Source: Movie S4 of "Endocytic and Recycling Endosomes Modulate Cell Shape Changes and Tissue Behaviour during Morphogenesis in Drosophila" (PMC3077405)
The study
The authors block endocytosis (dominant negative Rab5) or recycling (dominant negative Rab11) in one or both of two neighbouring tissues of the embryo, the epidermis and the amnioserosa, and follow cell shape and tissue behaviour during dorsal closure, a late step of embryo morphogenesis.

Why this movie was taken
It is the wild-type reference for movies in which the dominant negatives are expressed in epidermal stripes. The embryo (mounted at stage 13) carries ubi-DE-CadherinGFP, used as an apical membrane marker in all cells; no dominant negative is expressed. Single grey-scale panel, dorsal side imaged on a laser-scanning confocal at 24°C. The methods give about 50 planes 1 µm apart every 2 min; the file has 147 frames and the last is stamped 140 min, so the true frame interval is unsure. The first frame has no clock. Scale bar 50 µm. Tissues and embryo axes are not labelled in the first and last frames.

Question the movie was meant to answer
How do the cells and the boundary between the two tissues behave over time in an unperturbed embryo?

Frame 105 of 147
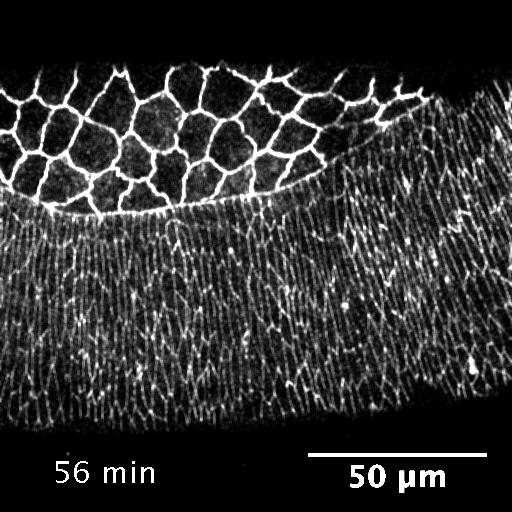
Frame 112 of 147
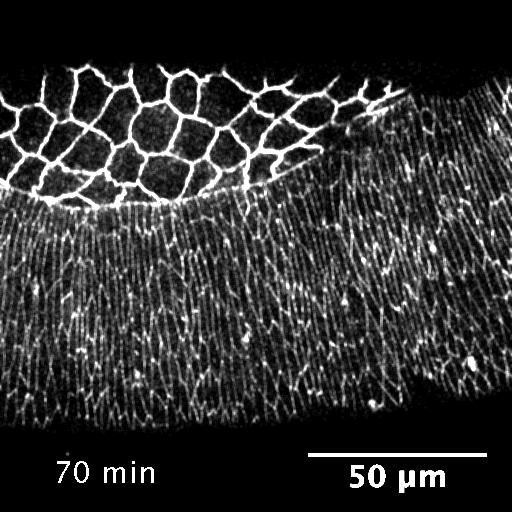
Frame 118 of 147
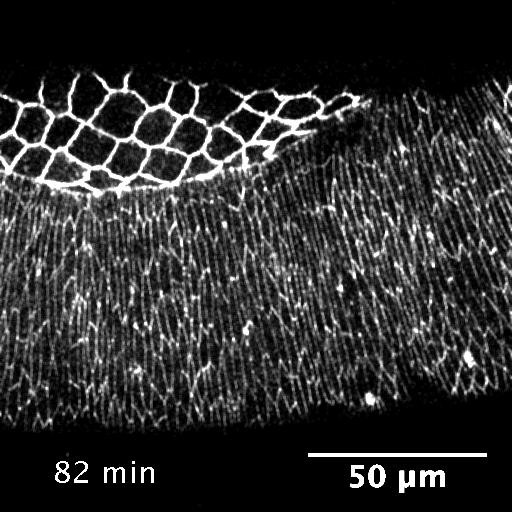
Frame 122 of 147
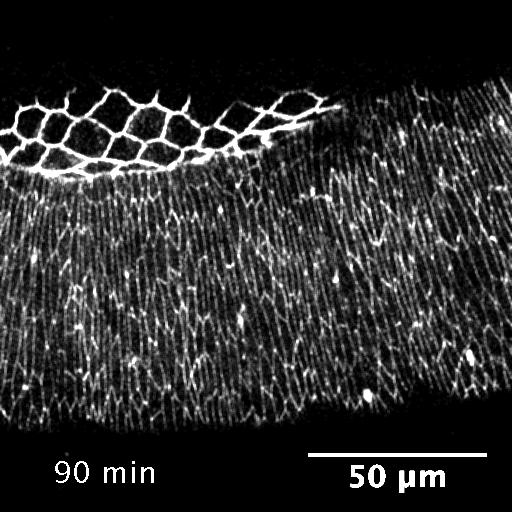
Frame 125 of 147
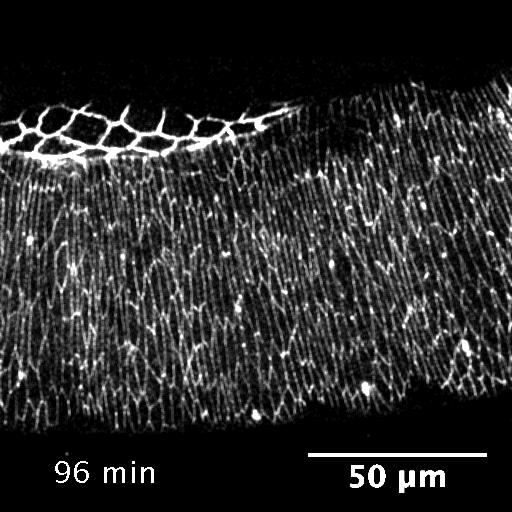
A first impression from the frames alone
Boundary rows flatten in order against the edge, almost only dorsoventrally, under thickened cadherin. Seen: cells nearest the edge become slits while cells farther dorsal stay open; then the next row flattens. Lengthwise spacing of vertices changes little, and bright cadherin accumulates along the edge until few apices remain open by frame 142. Inference: constriction may be directional and graded from the edge, or the edge may override and tuck these cells underneath, crowding their junctions. A row-by-row order suggests a cue or geometry set by the epidermal contact. Tilt near the imaging limit adds to it late.

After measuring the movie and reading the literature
Edge amnioserosa cells flatten more than inner ones
As a fly embryo closes its back, most of the covering cells that touch the advancing skin narrow faster toward thin slits than cells farther in, but all rows narrow together and the rows overlap.

During dorsal closure the amnioserosa shrinks as the epidermis advances. The first reader proposed that its cells flatten row by row against the epidermal edge, almost only dorsoventrally, under thickening cadherin.

What could not be tested comes first. There are no z-sections, myosin or basolateral marker, so height corrected for surface slope, tucking and active constriction are open. Cells were tracked in one embryo only.

There, the 16 tracks that run from frame 101 to 117 give height losses of 30-57% in 6 row 1 cells, 11-43% in 8 row 2 cells and 25-36% in 2 row 3 cells. Row 1 loses more in 43 of 48 pairs, but only 3 of 6 row 1 cells exceed every row 2 cell. Length along the edge changes by 12% or less in 12 of 16; one row 1 cell loses 35%. So flattening is mainly dorsoventral and graded from the margin, with overlap. It is not a strict sequence: row 2 narrows while row 1 does, and row 1 was already shorter at frame 90.

Two parts need trimming. Dorsal rows vanish in frames 118-128 and return at 129 because the imaged depth changes, so few open apices late is partly an acquisition effect. The bright edge widens (3.9 to 8.5 px) but is saturated, so crowding cannot be told from more cadherin.

Still frames of wild-type S1 agree (H/L 0.62 at the edge, 1.10 in the central third at frame 86), as do 3 of 4 frames of S5 (0.46 and 0.83 at frame 70); S5 frame 78 shows no difference. Fragments along my traced line favour the claim there. In S7, seen by eye, edge cells lengthen and the tissues separate.

Tilt alone is unlikely, since dorsal rows in S4 should be foreshortened most yet are tallest (inference), but a local fold at the edge is not excluded. The narrowing corner explains the strongest row 2 loss. My best account is mainly dorsoventral contraction advanced near the margin, with some marginal cells passing beneath the epidermis; one fading cell near x=330 fits. A cue from the epidermis is untested.

The paper states D/V contraction followed by A/P elongation, plots 5 cells without rows and shows the compressed band in Fig. 3D. PMC10775355 states additional ingression next to the lateral epidermis. Earlier contraction of edge rows is, from recall, also described, but those papers could not be opened or were not found. What remains new is only the per-row numbers, and the finding is of low interest.

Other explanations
1. Surface tilt as the whole cause. Against: in S4 dorsal rows are nearer the depth limit and should look more foreshortened, yet they stay taller (inference). For: in S1 and S5 the margin may be the steeper part, and a local fold at the edge would foreshorten row 1 in every view. Not testable without z. 0.15 as main cause; likely a late contributor.
2. Similar absolute narrowing acting on cells that began shorter. For: row 1 already shorter at frame 90, and the two shortest row 1 cells at frame 101 (21 and 33 px) lose 12 and 17 px, like several row 2 cells. Against: the other four row 1 cells began at 47-60 px, no shorter than row 2, and lose 16-27 px, against 4-18 px in row 2. 0.15.
3. Active constriction of the margin without tucking. Cannot be separated. 0.3.
4. Geometry of the eye-shaped opening, which narrows at the corner. For: the row 2 cell that loses most (43% by frame 117, 57% by 120) and the row 3 cell that loses 36% lie toward the leading corner. Against: central row 1 cells (x111, 57%; x147, 52%) also flatten. Contributor, 0.5.
5. More cadherin at the edge. Saturation prevents a test; crowding is enough. 0.15.

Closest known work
Nearest opened: PMC3077405 (source): contraction mainly in D/V, then A/P elongation. Same direction of change; no comparison of rows.
PMC10775355 (opened at passages): rising aspect ratio in amnioserosa cells, modelled as uniaxial deformation, and additional ingression at the canthi and adjacent to the lateral epidermis; peripheral cells are excluded from the comparison. Same: marginal loss and elongation. Differs: no flattening by row in the passages read.
PMC4656187 (opened at passages): marginal cells under-sampled, given as the reason mean area lies above the template, so marginal cells are implied to be smaller; no order.
PMC3208594, PMC12402285, PMC8411571, PMC9148979 (opened at passages): no row order found.
Not openable: PMC3296024, PMC2175161. From recall, untested: earlier contraction or arrest of pulsing near the edge (Gorfinkiel 2009; Solon 2009) and marginal cells beneath the epidermis (Kiehart 2000; Wada 2007). What is left as new after the opened papers is only the per-row numbers.

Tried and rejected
First automatic edge let epidermal pieces into row 1; numbers discarded. Late count of open apices rejected because the imaged depth shifts and is reset at frame 129. Cadherin amount not measurable because of saturation. Row 1 medians of L at frames 117 and 122 rejected as fragmented. My earlier range of 22-33% for row 2 left out higher row 2 tracks (34, 38, 44 and 57% at frame 120) and mixed end frames; all tracks are now counted at one end frame. In S1 and S5 some edge regions are fragments cut by my traced line, which lowers H at the edge and favours the claim.

